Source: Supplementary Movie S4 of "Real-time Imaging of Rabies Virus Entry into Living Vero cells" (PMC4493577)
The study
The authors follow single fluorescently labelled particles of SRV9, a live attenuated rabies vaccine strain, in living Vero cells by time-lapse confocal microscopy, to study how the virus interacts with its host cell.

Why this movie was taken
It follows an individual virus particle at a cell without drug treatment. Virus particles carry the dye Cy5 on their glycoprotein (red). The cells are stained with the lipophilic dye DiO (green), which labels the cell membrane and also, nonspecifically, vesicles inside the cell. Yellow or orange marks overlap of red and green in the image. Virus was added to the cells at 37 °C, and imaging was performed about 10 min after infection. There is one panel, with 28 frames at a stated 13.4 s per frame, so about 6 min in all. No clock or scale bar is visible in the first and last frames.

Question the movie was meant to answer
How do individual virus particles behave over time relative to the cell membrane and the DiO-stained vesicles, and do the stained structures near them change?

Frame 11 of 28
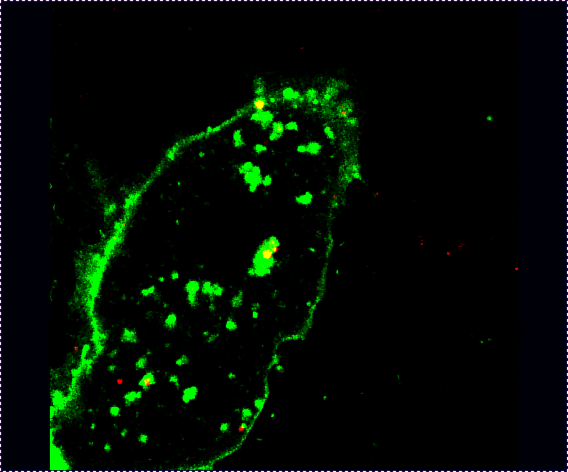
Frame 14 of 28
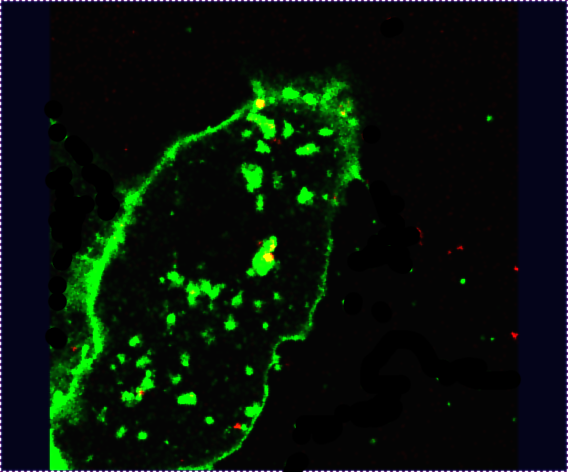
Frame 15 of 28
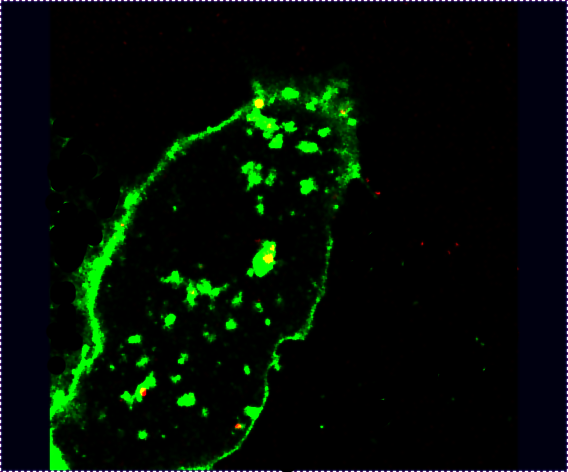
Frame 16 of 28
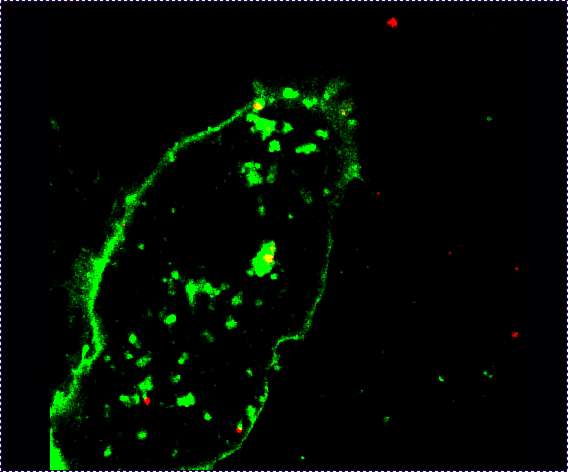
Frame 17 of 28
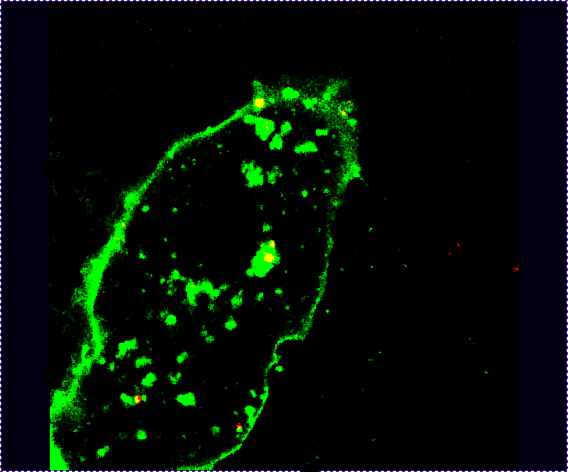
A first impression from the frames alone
A small DiO vesicle appears to leave the cluster, step to the virus-bearing body and merge into its upper end. Seen: a small DiO vesicle hangs below the cluster at frames 11-13, lies farther from it in each of frames 14-16, sits just above the large body at 17, and at 18-19 is replaced by dim DiO continuous with the body's upper end. The body is then taller at 20-21 and compact again by 22. The notes read this second lobe as the old lobe reappearing, which favoured close packing. Inference: the lobe may instead be newly delivered membrane, so the same body would be receiving vesicles while holding virus. That is how a maturing endosome behaves in other cells. Linking one vesicle across 13 s steps is uncertain, because it is dim at 16-18 and could be several vesicles or one leaving focus.

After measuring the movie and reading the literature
Small vesicle nears virus-bearing body; merging not shown
Once in one cell, a small dye-stained vesicle seems to approach a large virus-carrying body and lie against or over its top as a dim cap for about 40 seconds, but merging is not shown and the body's supposedly new lobe was already there.

Endosomes carrying virus often meet and merge with other vesicles. The first reader thought this movie caught one delivery: a vesicle leaves a cluster, steps to a virus-bearing body and becomes its second lobe.

What fails comes first. The bright second lobe is not new. It stood at the same height before the vesicle arrived and already held its own Cy5 spot. The approach is also not one secure track: in frame 17 a faint remnant stays near the old position while the candidate lies 17-18 px away, and automated tracking chose the remnant. Nor is this a general habit in these movies. A test that finds this event counts 9 approach-and-join events in the main movie against 16 when time is reversed, 48 against 48 in S6, and 11 against 10 in S7.

What is seen is one event in one cell. A small DiO object separates from the cluster at frame 12, moves from y 195 to 210 by frame 16, and an object stands just above the body in frames 17-18. With about 0.125 micrometre per pixel, inferred by matching the Figure 4A scale bar to the movie, this is about 4-5 micrometres in 80 s. The gap is otherwise almost empty, and an unrelated new object within 18 px is expected in about 4% of transitions, so one vesicle is likelier than two. The dark gap closes between frames 18 and 19, and a dim cap persists through 21 and is nearly gone at 22.

Fusion is untested. The body's corrected DiO is little changed at frames 18-21 and nominally higher at 22-25 (+6.8k to +9.0k, SE 2.8k), which favours some gain, but the reference falls with time and the display is rescaled between frames. A vesicle pasted at the body's edge would be detected; one pasted into the saturated core would not. The cap may have been absorbed, left focus or moved away. No compartment marker was used, so nothing shows what either structure is or that virus matters.

Figure 4B-H matches frames 19-25 by eye, and its first panels print the dim-topped body unmarked; the text treats only the cell tip. Merging of virus-bearing endosomes is established for dengue, and contact or fusion with separate domains for EGF endosomes. What is left as new is a single, unmarked look-alike with rabies vaccine virus.

My judgement: an ordinary encounter with contact or overlap, about 60% likely; true fusion about 20%. Unsaturated, fast volumetric imaging with endosome markers and a fluid cargo would decide.

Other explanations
1) Fusion or membrane delivery, about 20%. For: gap closes, the cap shrinks towards the body and is nearly gone at f22, and DiO is nominally higher at f22-25. Against: cap unmixed for about 40 s; the lobe and its Cy5 spot pre-exist; at f18-21 the gain is within about 1.4 SE and below that of a whole vesicle pasted at the edge. Not excluded: the core is saturated.
2) Different vesicles at successive positions, about 15%. For: the f17 remnant, the 17-18 px step, DiO loss at f16. Against: timing, empty gap, about 4% chance rate.
3) Cap is the body's own membrane moving into focus, about 5%. For: the outline reached as high in f2-11 and a side projection appears at f17-20. Against: a separate object just above it in f17-18.
4) Noise or display scaling, <1%: a many-pixel object over successive frames, though scaling alters the dim edges.

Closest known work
Nearest: PMC2592694 (passages opened): dengue-bearing endosomes in BS-C-1 cells merge with other endosomes; 45% acquire Rab7 by merging. Same: a virus-bearing compartment meets other vesicles. Differs: identified compartments, faster imaging, merging shown. Left as new: only that a similar-looking encounter is seen once with rabies vaccine virus and an unspecific dye.
PMC7194439 (passages opened): EEA1/EGF endosomes fuse yet keep separate domains, or approach, fail to fuse, part and return. Same: contact with distinct domains. Differs: no virus, markers used.
PMC9359993 (passages opened): kiss-and-run of Rab5/Rab11 vesicles on SNX1 endosomes with 4-7 s periodicity. Same: temporary docking. Differs: shorter than one frame here, markers, no virus.
PMC4493577 (source, passages opened): vesicle binding and fusion claimed at the tip only.
PMC4963122 (search abstract only): rabies-G virus uptake in neurons.

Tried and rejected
Lobe as newly delivered membrane: rejected by its position and Cy5 spot. One continuous automated track: failed at f16-17. DiO gain: depends on baseline, nominally positive late. Injection control: sensitive at the edge, blind in the core. General capture by large bodies: no excess over reversed time in main, S6, S7.

